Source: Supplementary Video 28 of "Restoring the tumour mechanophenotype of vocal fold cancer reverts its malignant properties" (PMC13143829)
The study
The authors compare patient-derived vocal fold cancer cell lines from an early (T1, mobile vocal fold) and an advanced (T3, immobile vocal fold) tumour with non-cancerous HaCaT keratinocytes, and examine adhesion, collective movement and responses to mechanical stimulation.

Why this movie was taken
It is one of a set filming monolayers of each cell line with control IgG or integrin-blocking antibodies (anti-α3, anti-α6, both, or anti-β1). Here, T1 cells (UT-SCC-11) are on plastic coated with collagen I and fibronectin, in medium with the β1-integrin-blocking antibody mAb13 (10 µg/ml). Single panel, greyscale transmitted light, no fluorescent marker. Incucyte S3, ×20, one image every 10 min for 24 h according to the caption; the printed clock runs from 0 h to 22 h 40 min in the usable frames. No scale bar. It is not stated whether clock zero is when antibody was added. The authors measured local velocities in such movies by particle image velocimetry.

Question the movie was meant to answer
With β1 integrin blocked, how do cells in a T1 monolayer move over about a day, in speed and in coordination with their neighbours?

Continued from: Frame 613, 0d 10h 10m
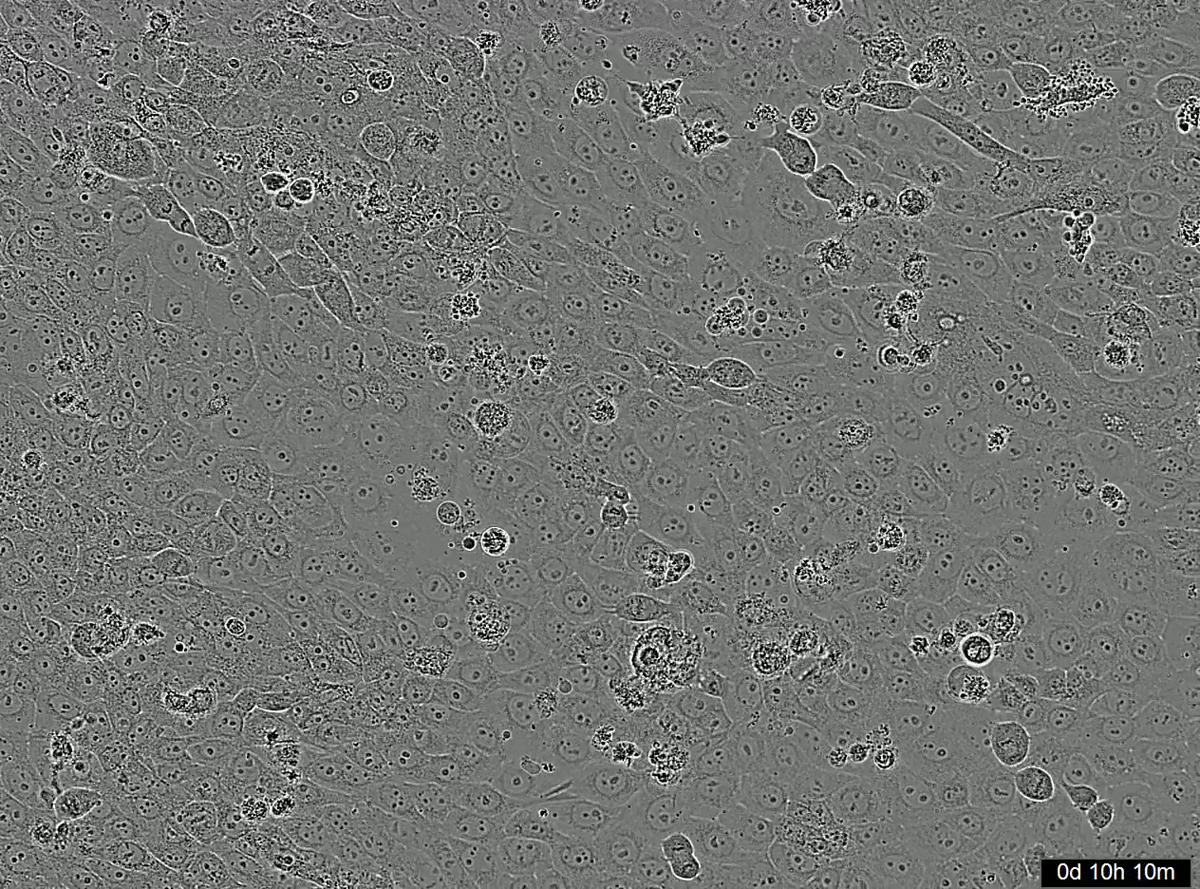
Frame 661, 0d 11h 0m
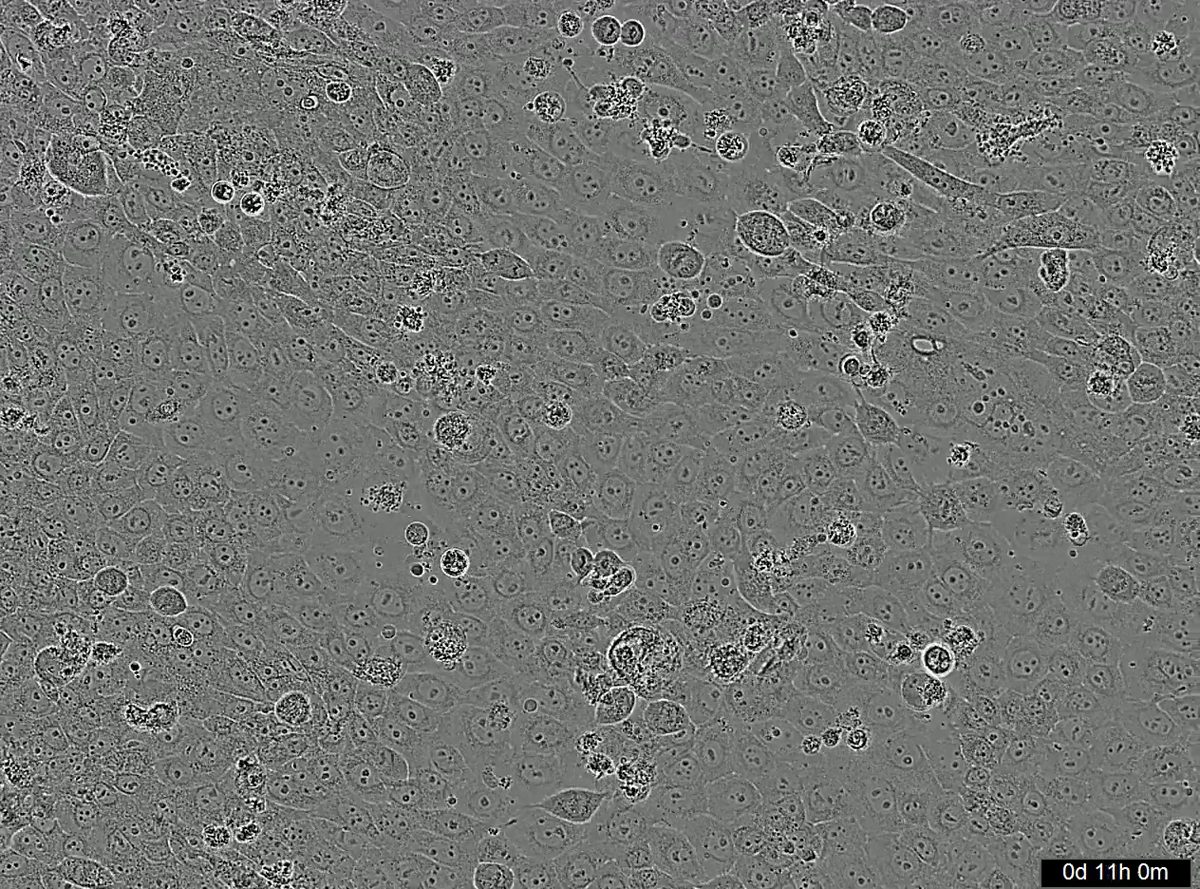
The T1 sheet is still flowing, while cells cycle quickly between anchored and rounded states. Near the upper edge, the two daughters of the elongated mitosis flatten by 10 h 30 min. As they spread, the large flat cell beside them retracts into a spindle, then an oval by 11 h 0 min, probably entering mitosis. Farther along that edge, another cell goes from spindle to sphere to two round daughters between 10 h 40 and 11 h 0 min. Several round cells beyond the ring-shaped cell also flatten within about 30 minutes, so residual grip persists.

Most landmarks advance about one cell width, but the ring-shaped cell covers only about half, and its trailing neighbours close in. Upper cells keep heading toward the mid-sheet while one cluster on the opposite side veers toward them, strengthening the convergence noted earlier.

A clear vacuole-like space swells within a broad, vacuolated region. It may be fluid uptake, or a gap opening between cells. A blebbed cell nearby compacts, repeating the earlier sequence of death.

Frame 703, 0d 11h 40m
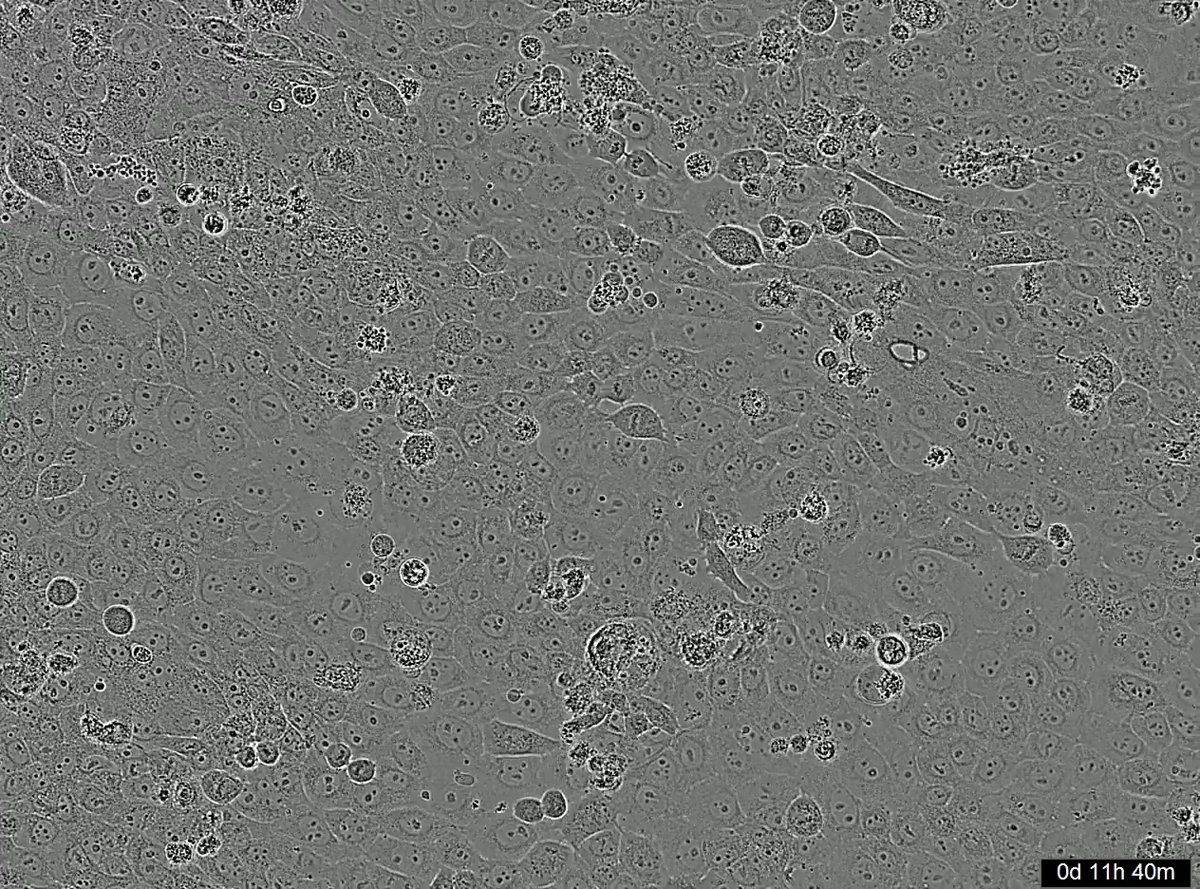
The T1 sheet keeps flowing, but its motion is now uneven in speed as well as heading. Cells ahead in the flow advance about one cell width, while those around the vacuole-like space cover about half that or less. Faster cells downstream should stretch the layer, and convergence from its flanks probably supplies some of the needed cells. Locally, the ring-shaped cell again lags as its trailing neighbours close in.

Mitosis again shows residual grip. Below the vacuole-like space, two tapered cells divide by 11 h 20 min without fully rounding, and their daughters are flattened by 11 h 30 min. By contrast, a spindle-shaped cell below the ring-shaped cell becomes a sphere by 11 h 10 min and a pair by 11 h 40 min. A round cell near the far edge keeps a metaphase-like bar throughout, so mitotic progress varies.

A refractile oval cell breaks into granular blebs by 11 h 30 min, probably dying.

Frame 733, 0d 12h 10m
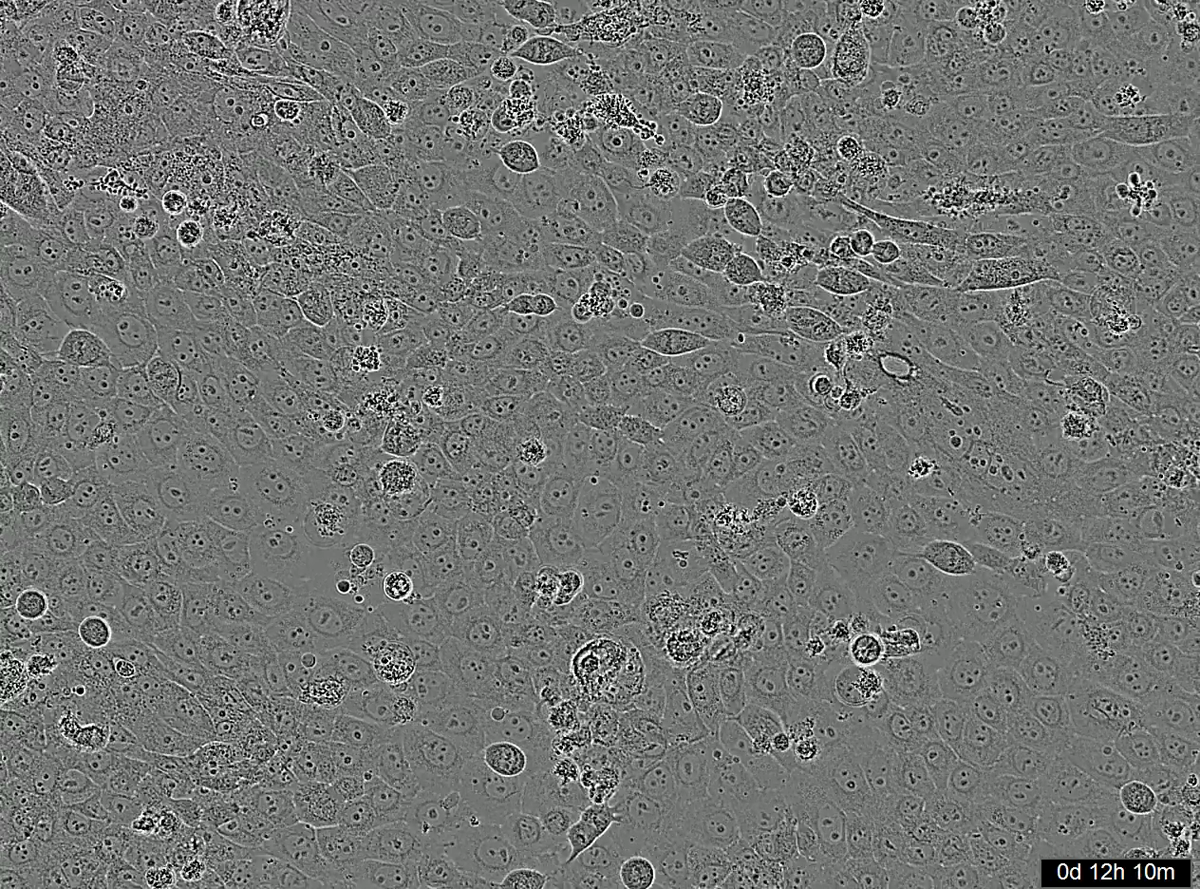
The T1 sheet is narrowing locally as it flows, strengthening the case for convergence. Upper cells descend toward the vacuole-like space faster than it retreats, and a granular patch there becomes longer along the flow and narrower across it. Faster downstream cells may be pulling on coupled neighbours, though unequal crawling could do the same. The space has widened slightly, so local tension or fluid entry remain options.

Mitosis is brisk in this region. A large oval cell splits by 11 h 50 min and its daughters are lengthening by 12 h 0 min. A tapered mid-sheet cell with a metaphase-like bar divides by 12 h 0 min, its daughters flat 10 minutes later. A nearby spindle cell instead becomes a sphere, then a compact pair by 12 h 10 min. Below the ring-shaped cell, the earlier pair has flattened while a triangular neighbour rounds into apparent metaphase. Residual grip thus still supports rapid respreading.

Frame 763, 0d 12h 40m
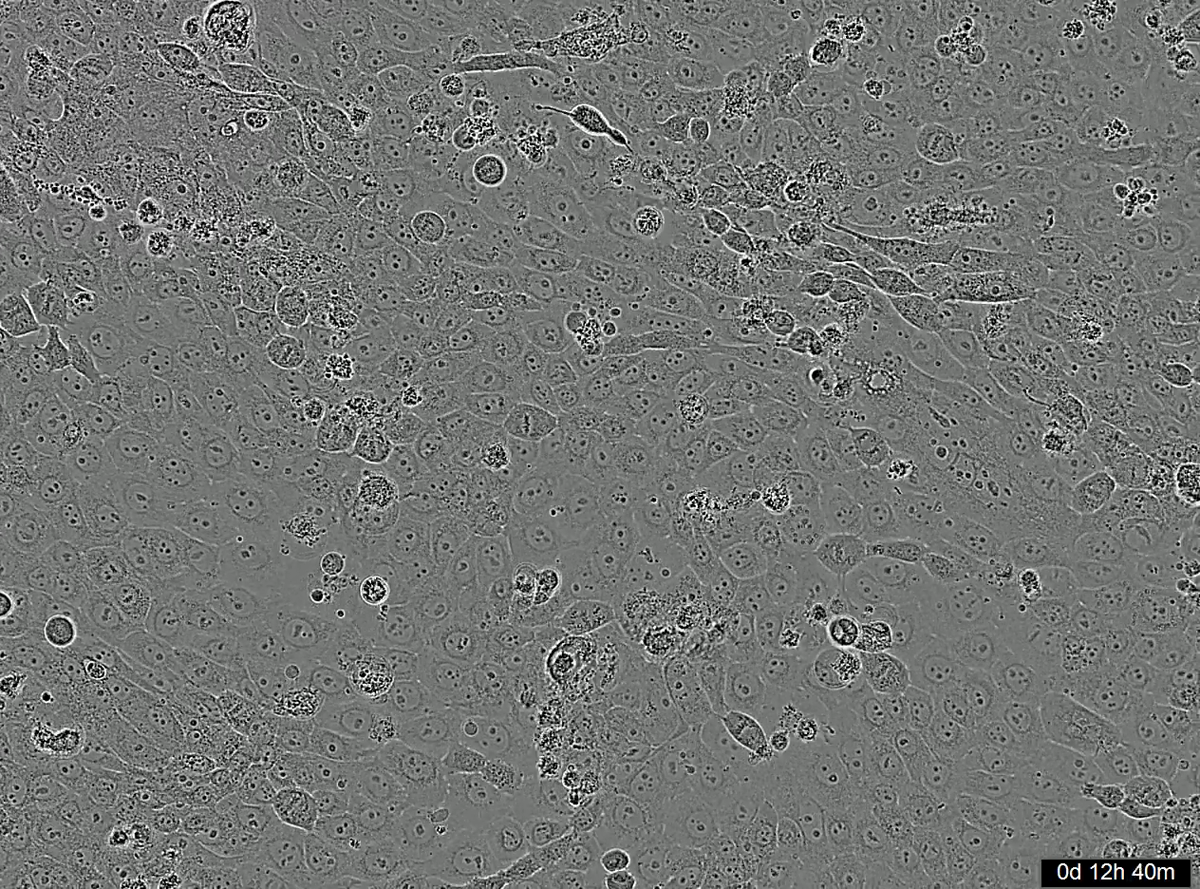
The T1 sheet keeps flowing and converging, and a wave of divisions again shows residual grip. The ring-shaped cell no longer lags: it moves a little over half a cell width in 30 minutes, like cells ahead of it. Upper cells behind it still move mainly toward mid-sheet, so coordination stays regional.

The vacuole-like space collapses within 10 minutes, leaving a small ring bordered by beads that changes little afterwards. Steady stretching does not explain this; sudden drainage or contraction of its rim probably does.

A tapered mid-sheet cell separates its chromosomes by 12 h 20 min without rounding, and its daughters are thin and flat by 12 h 40 min. A spherical cell near the ring-shaped cell splits by 12 h 20 min and its daughters are flat 10 minutes later. Both routes thus end in rapid respreading.

Near the upper edge, a granular, blebbed body becomes a dense spindle with tails, so blebbing does not always end in a compact sphere. It may be a dying cell still anchored, or one recovering.

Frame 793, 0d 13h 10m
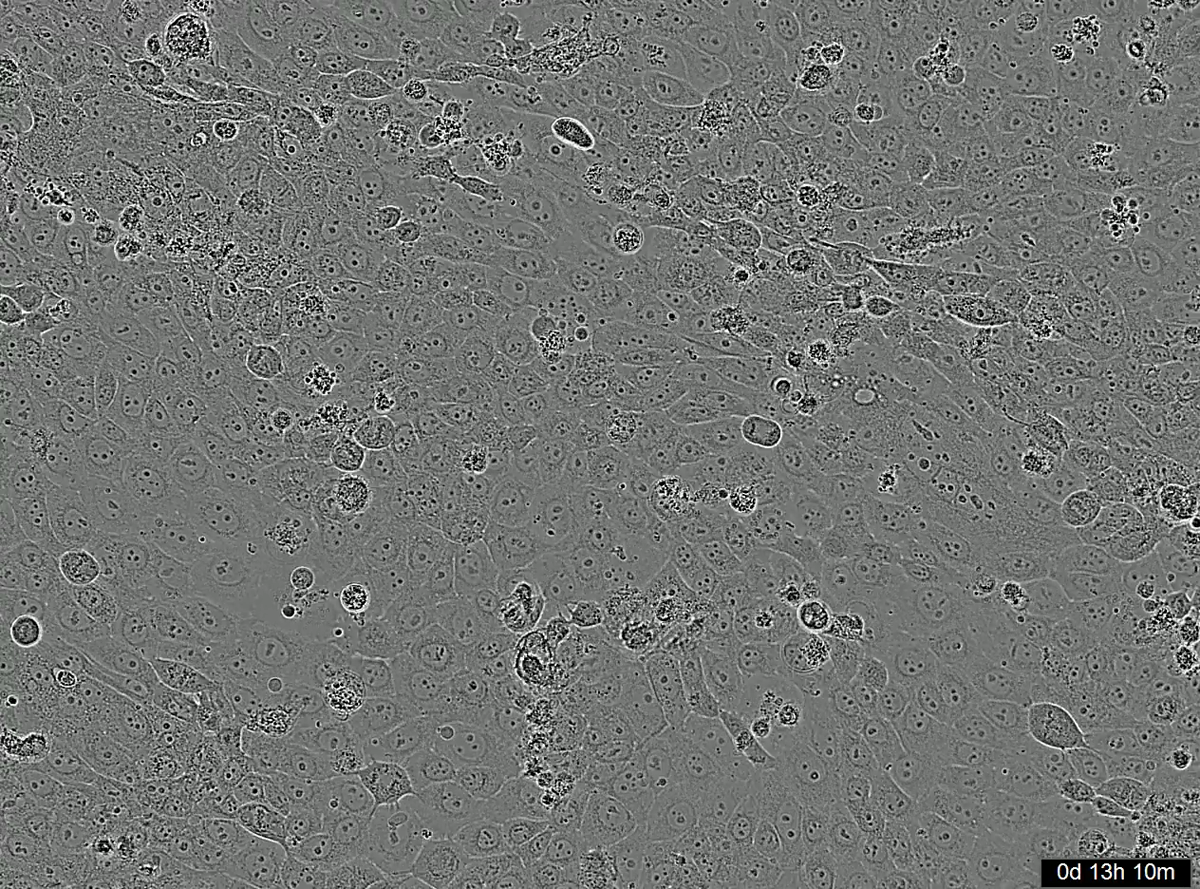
The T1 sheet keeps flowing and converging while divisions cluster around the vacuole-like space, so residual grip still lets daughters rejoin it. Below the space, a tapered cell with a metaphase bar becomes a pair by 13 h 0 min and blends into the sheet 10 minutes later, while a neighbour goes from flat to oval to apparent anaphase by 13 h 10 min. Near the upper edge, a smooth sphere splits by 12 h 50 min and its daughters extend angular processes, so even full rounding is readily reversed.

The dense, tailed spindle contracts into a smooth, refractile oval within 30 minutes. Having lost its attachments, it looks less like a recovering cell; it is probably dying, though mitotic rounding is possible.

The beads around the collapsed space disappear, leaving a small smooth vesicle. They may have been membrane remnants that the rim reabsorbed.

The ring-shaped cell covers over half a cell width, cells around the vesicle less, and upper cells still descend toward mid-sheet.

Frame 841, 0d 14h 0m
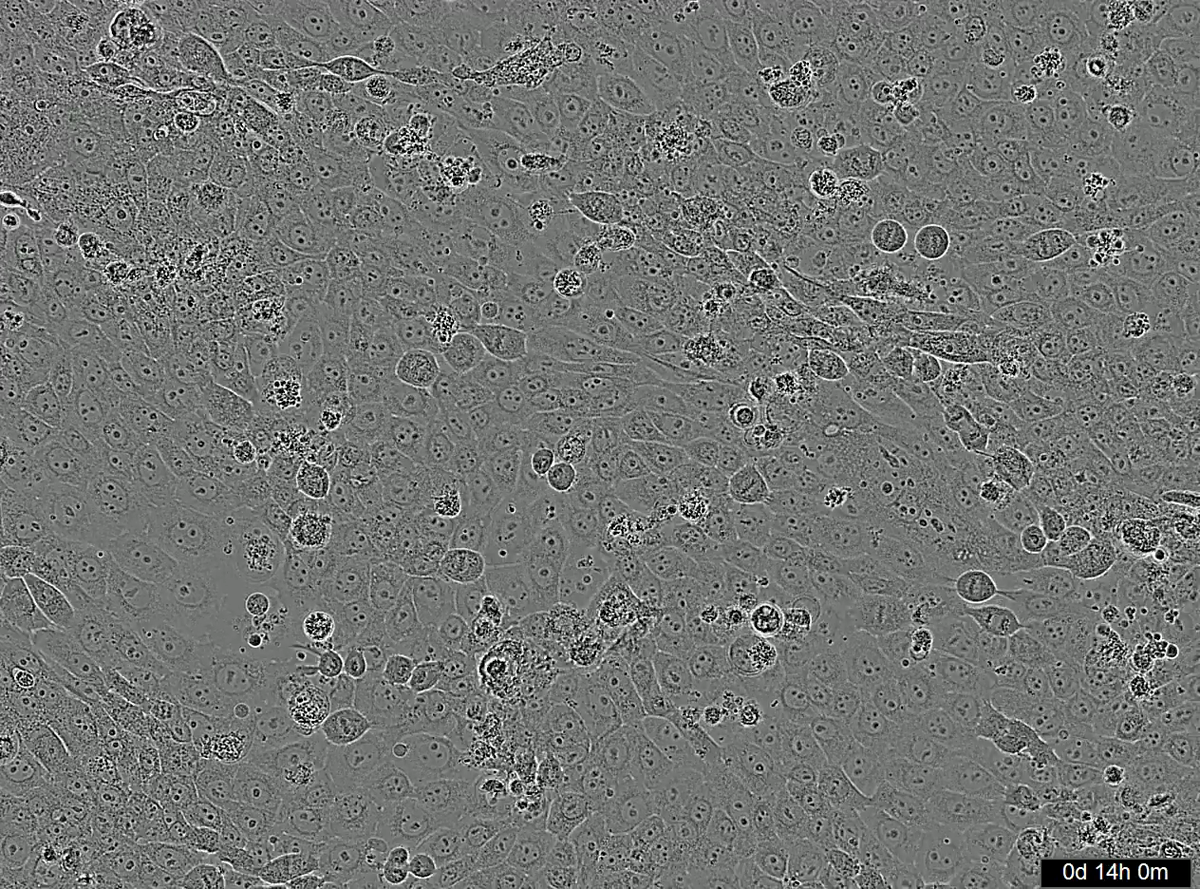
The T1 sheet divides in synchronised local pairs while still flowing. Above the elongated granular patch, two flat neighbours retract by 13 h 40 min, become spheres within 10 minutes, and show metaphase-like bars by 14 h 0 min. Near the ring-shaped cell, two other neighbours round together and both split by 14 h 0 min. Such partners are probably sisters sharing cell-cycle timing, though a shared mechanical cue is possible; I did not trace their lineage.

Cells right next to them again differ in rounding. One beside the spheres stays elongated with its bar, and below the vesicle a sphere tethered by a spike lies beside a tapered metaphase cell. Local adhesion or tension, rather than the antibody alone, probably sets how far each rounds.

The oval from the tailed spindle collapses into a small lumpy body by 13 h 40 min, which favours death over mitosis.

The ring-shaped cell covers about three-quarters of a cell width, and cells around the vesicle now travel about as far, so their lag has eased.

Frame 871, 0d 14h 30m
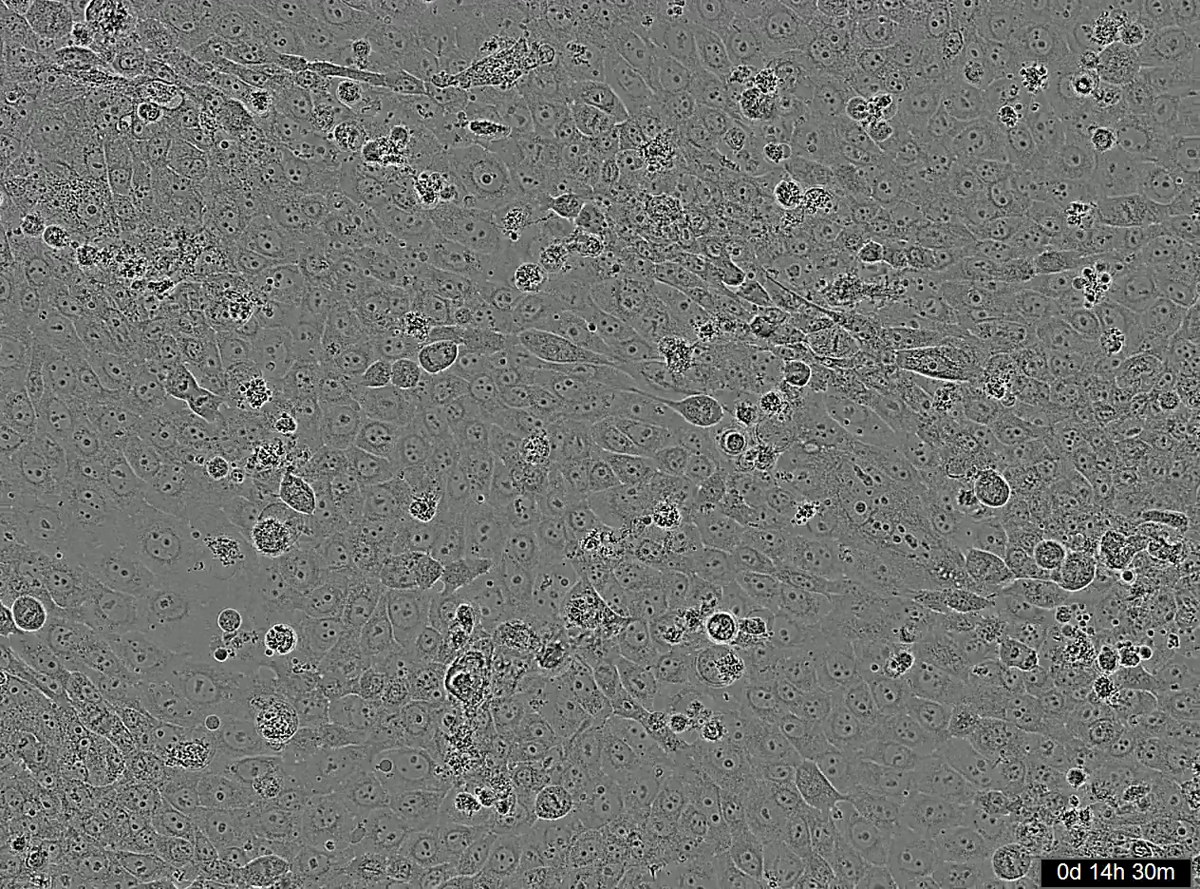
Mitosis in the T1 sheet runs from metaphase to respread daughters within 30 minutes, so residual grip still works quickly while the layer flows. Of the two spheres above the elongated granular patch, one splits by 14 h 10 min and the other by 14 h 20 min; most daughters are flattening by 14 h 30 min. This close timing fits the suspected sister pair. Their elongated neighbour divides lengthwise by 14 h 20 min, and its daughters soon flatten. Two adjacent tapered cells at the far edge meanwhile become spheres together.

Below the vesicle, the spike-tethered sphere elongates and divides along the spike's axis, leaving tapered daughters that spread in line. In other cells, retraction fibres anchored by integrins orient the spindle; remaining anchors probably do so here, although stretch along the flow could also contribute.

The ring-shaped cell and cells around the vesicle each travel over half a cell width, keeping similar speeds. Some downstream cells near the upper edge veer away from the ring-shaped cell's course, so headings still differ regionally.

